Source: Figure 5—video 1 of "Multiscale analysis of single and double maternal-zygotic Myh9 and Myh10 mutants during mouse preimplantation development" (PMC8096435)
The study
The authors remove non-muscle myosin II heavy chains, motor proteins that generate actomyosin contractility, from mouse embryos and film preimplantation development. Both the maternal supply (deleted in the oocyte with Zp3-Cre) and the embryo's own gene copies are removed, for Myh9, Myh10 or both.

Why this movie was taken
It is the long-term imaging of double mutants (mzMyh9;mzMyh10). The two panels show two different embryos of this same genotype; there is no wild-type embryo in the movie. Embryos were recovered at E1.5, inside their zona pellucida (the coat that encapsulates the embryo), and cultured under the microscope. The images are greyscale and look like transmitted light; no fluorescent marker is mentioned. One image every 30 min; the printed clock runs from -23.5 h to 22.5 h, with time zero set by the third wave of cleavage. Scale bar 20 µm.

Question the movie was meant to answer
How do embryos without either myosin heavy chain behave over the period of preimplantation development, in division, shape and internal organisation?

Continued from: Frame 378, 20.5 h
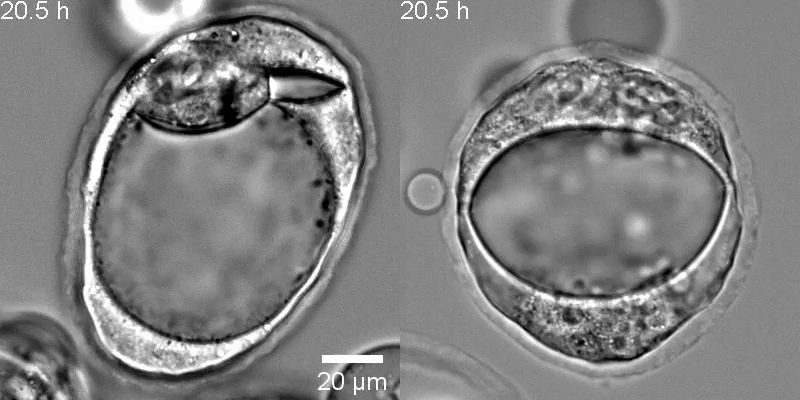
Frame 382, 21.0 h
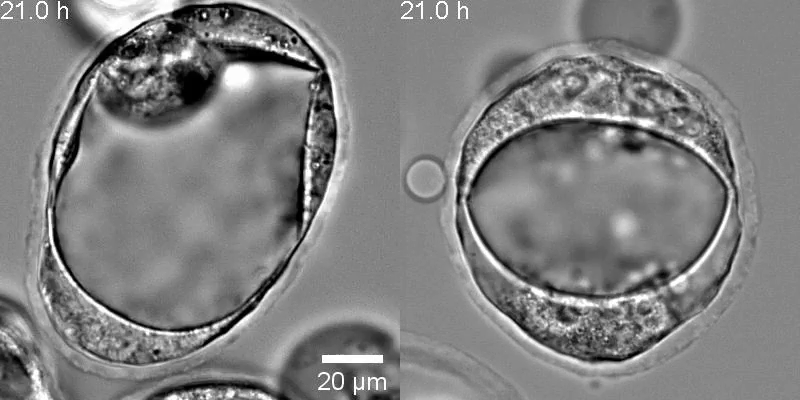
The four-cell-derived embryo has joined its last two cavities in this plane, leaving one lumen about 82 µm wide. The thin bridge that separated the small upper lumen is gone. The outer cell that formed it now ends at the old pointed corner, and the central cluster no longer touches it. The sharp corner remains, but now as part of the main cavity. The upper lumen thus shrank first, then opened by losing a cell contact rather than emptying completely. Fluid pressure pulling on a weak adhesion could do this without strong contractility, though a clear shift in plane at the same moment exaggerates the change.

Freed on that side, the cluster rounds up to about 40 µm wide and bulges into the fluid, still attached to the opposite wall. Adhesion and residual cortical tension could round it. The outer cell is a flattened lens about 54 µm long, resembling trophectoderm in shape only.

The two-cell embryo's lumen, still sealed, widens further to about 61 µm while its length reaches 87 µm, so fluid is still accumulating.

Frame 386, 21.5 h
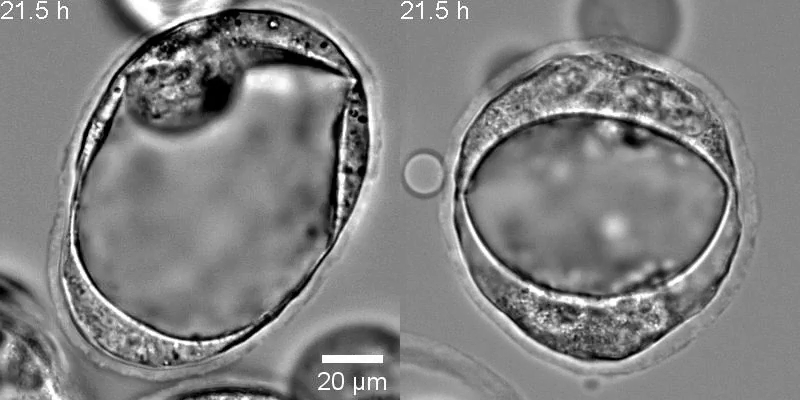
The four-cell-derived embryo keeps its single lumen open after the last merger, so the joined cavities are not resealing or collapsing. The embryo shifts within the field, but the lumen stays about 82–84 µm wide, within tilt and focus variation. No bridge reforms at the old upper corner, making real loss of that contact more likely than a passing change of plane. The outer cells still meet there at a sharp point, so the seal to the outside apparently survived the opening inside.

The central cluster still hangs from the wall and bulges into the fluid, about 36 µm wide against 39 before. It has not spread flat over the wall, suggesting that cohesion and residual cortical tension balance its adhesion to the outer cells. The dark cleft beside it is sharper, and ring-like bodies are clearer within it, consistent with an interphase nucleus.

The two-cell embryo's lumen is still swelling slowly, to about 88 by 62 µm, and its cells are thinning as it does, since the embryo's outline grows less than the cavity.

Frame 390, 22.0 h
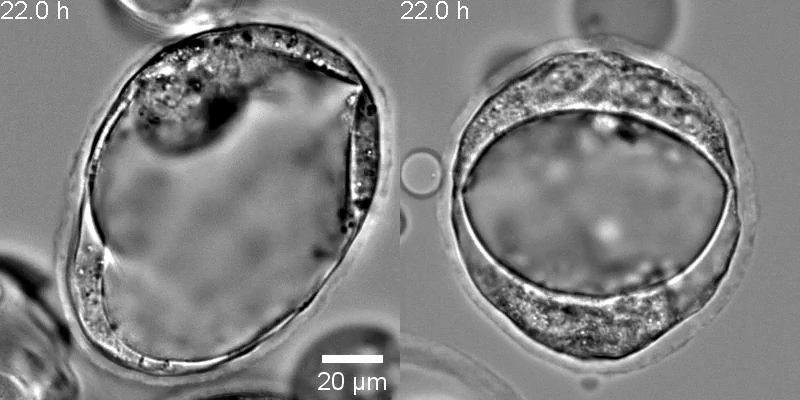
The four-cell-derived embryo keeps its single lumen, and its outer cells may be stretching further around it. The end wall opposite the cluster, a crescent roughly 10 µm thick at 21.5 h, is now mostly a rim of about 3 µm, and the cavity reaches nearer that end while the embryo's overall length hardly changes. Fluid pressure could thin a cell this way. However, the embryo has also turned, and the thicker cell body now lies along the neighbouring flank with a sharp step facing the lumen, so the plane may simply cut another part of the wall. One frame cannot separate these.

The lost bridge does not reform, and the outer cells still meet at a closed point. The cluster stays about 35 µm wide with its cleft. Its shoulder slopes more broadly into the wall, which could be early spreading, but that region is blurred.

The two-cell embryo continues its slow swelling, the lumen widening from about 62 to 64 µm with about 3% more area, so inflow still slightly exceeds loss.

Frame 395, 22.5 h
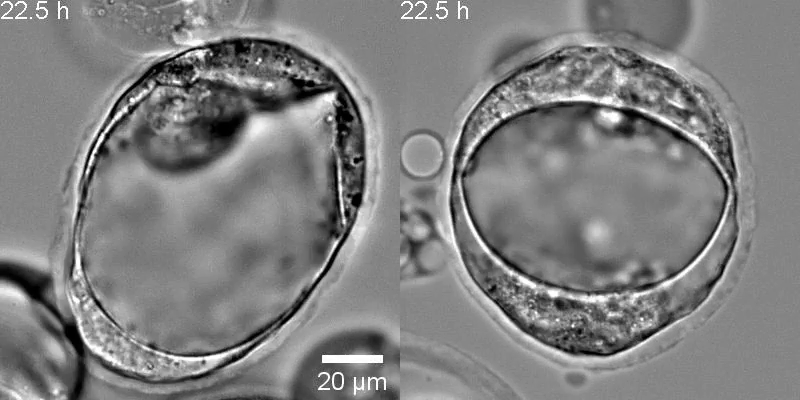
The four-cell-derived embryo ends the movie holding one stable lumen, about 85 µm wide, while its outer cells show no lasting thinning. The end wall opposite the cluster is again a smooth crescent about 10 µm thick, and the step on the neighbouring flank is gone, so last note's stretching was probably turning of the embryo. The central cluster remains about 37 µm wide and rounded, and a dark border now separates part of its shoulder from the overlying cell. This weakens the early-spreading reading and favours cohesive inner cells attached to a covering layer, although this border may simply have come into focus. The outer cells still meet at a closed corner.

The two-cell embryo is still filling at the end: its lumen measures about 89 by 64 µm, with roughly a third more section area than at 18.0 h, and the two sealing contacts remain pointed.

Together, the two embryos suggest that without these myosins cytokinesis becomes unreliable, yet fluid accumulation and retention continue with very few cells. Cell identity cannot be judged without markers.

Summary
Normally, non-muscle myosin II closes cleavage furrows, compacts the embryo and sorts cells, while the outer epithelium pumps fluid into the blastocoel. Without MYH9 and MYH10, these two embryos keep a mitotic and fluid-filling programme but divide unreliably. Each starts as one apparently binucleate cell (-23.5 h), probably after a failed cleavage. Near -18.5 h one divides, while the other's furrow regresses. Both have divided by -0.5 h, giving four and two cells, and their contacts then broaden.

The two-cell embryo opens a lumen between its cells at 5.5 h and keeps enlarging it through a fourth mitosis (about 11.5 h) that adds no visible partition. It is still swelling slowly at the end, to about 89 by 64 µm, its area up by about a third after 18.0 h. The four-cell embryo divides incompletely (10.0–12.5 h), then opens several lumens from about 12.5–13.0 h. Two join by 19.5 h; the upper one shrinks and opens into the main cavity by 21.0 h. A small cluster remains attached inside. Ion-driven fluid entry behind sealed contacts is the probable mechanism.

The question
The movie answers partly. Division is unreliable but not abolished: furrows form, one regresses (-18.5 to -17.5 h), and the same embryo later divides (-0.5 h). Shape changes continue: contacts widen by 6.5 h, and both embryos swell around fluid by 17.5 h. Internal organisation differs with cell number: two cells enclose one lumen, while the four-cell-derived embryo reaches one lumen with an internal cluster after its cavities merge (17.5, 20.0 and 22.5 h).

With two embryos, no wild type in the movie and essentially one plane per time, it cannot measure delays, weaker compaction, exact cell number or cell fate. Nor can it separate the two myosins' roles. In another movie of the study, a wild-type embryo has its fourth wave at about 9–10.5 h and its first clear lumen at about 23 h, so mitotic timing here is close to normal while fluid appears early.

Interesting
1. The same embryo fails cytokinesis near -18.5 h but completes it by -0.5 h. Contractility may lie near a threshold, perhaps supplied by MYH14 or influenced by spindle geometry. The events are clear; the cause is a guess. Test by MYH14 depletion with spindle and actin imaging.

2. Lumens open early, at 5.5 h with two cells and about 12.5–13.0 h with four, against about 23 h in one wild-type embryo. Low cell number alone may not explain this: in the study's fused embryos with half the normal cell number, lumens were clear only after about 26–28 h, later than in their control. Loss of contractility, which might let fluid part cell contacts more easily, or very large polyploid cells could contribute. The order is clear, but with one embryo per case the link is weak. Test by fusing mutant and wild-type blastomeres to the same cell number and imaging polarity, junctions and lumen onset.

3. Lumens persist side by side, then join as partitions disappear by 19.5 and 21.0 h. Weak adhesion giving way under pressure might replace contractility-driven coarsening. Confidence is moderate, since focus shifts. Test with three-dimensional membrane imaging, a luminal tracer, pressure measurements and cadherin perturbation.

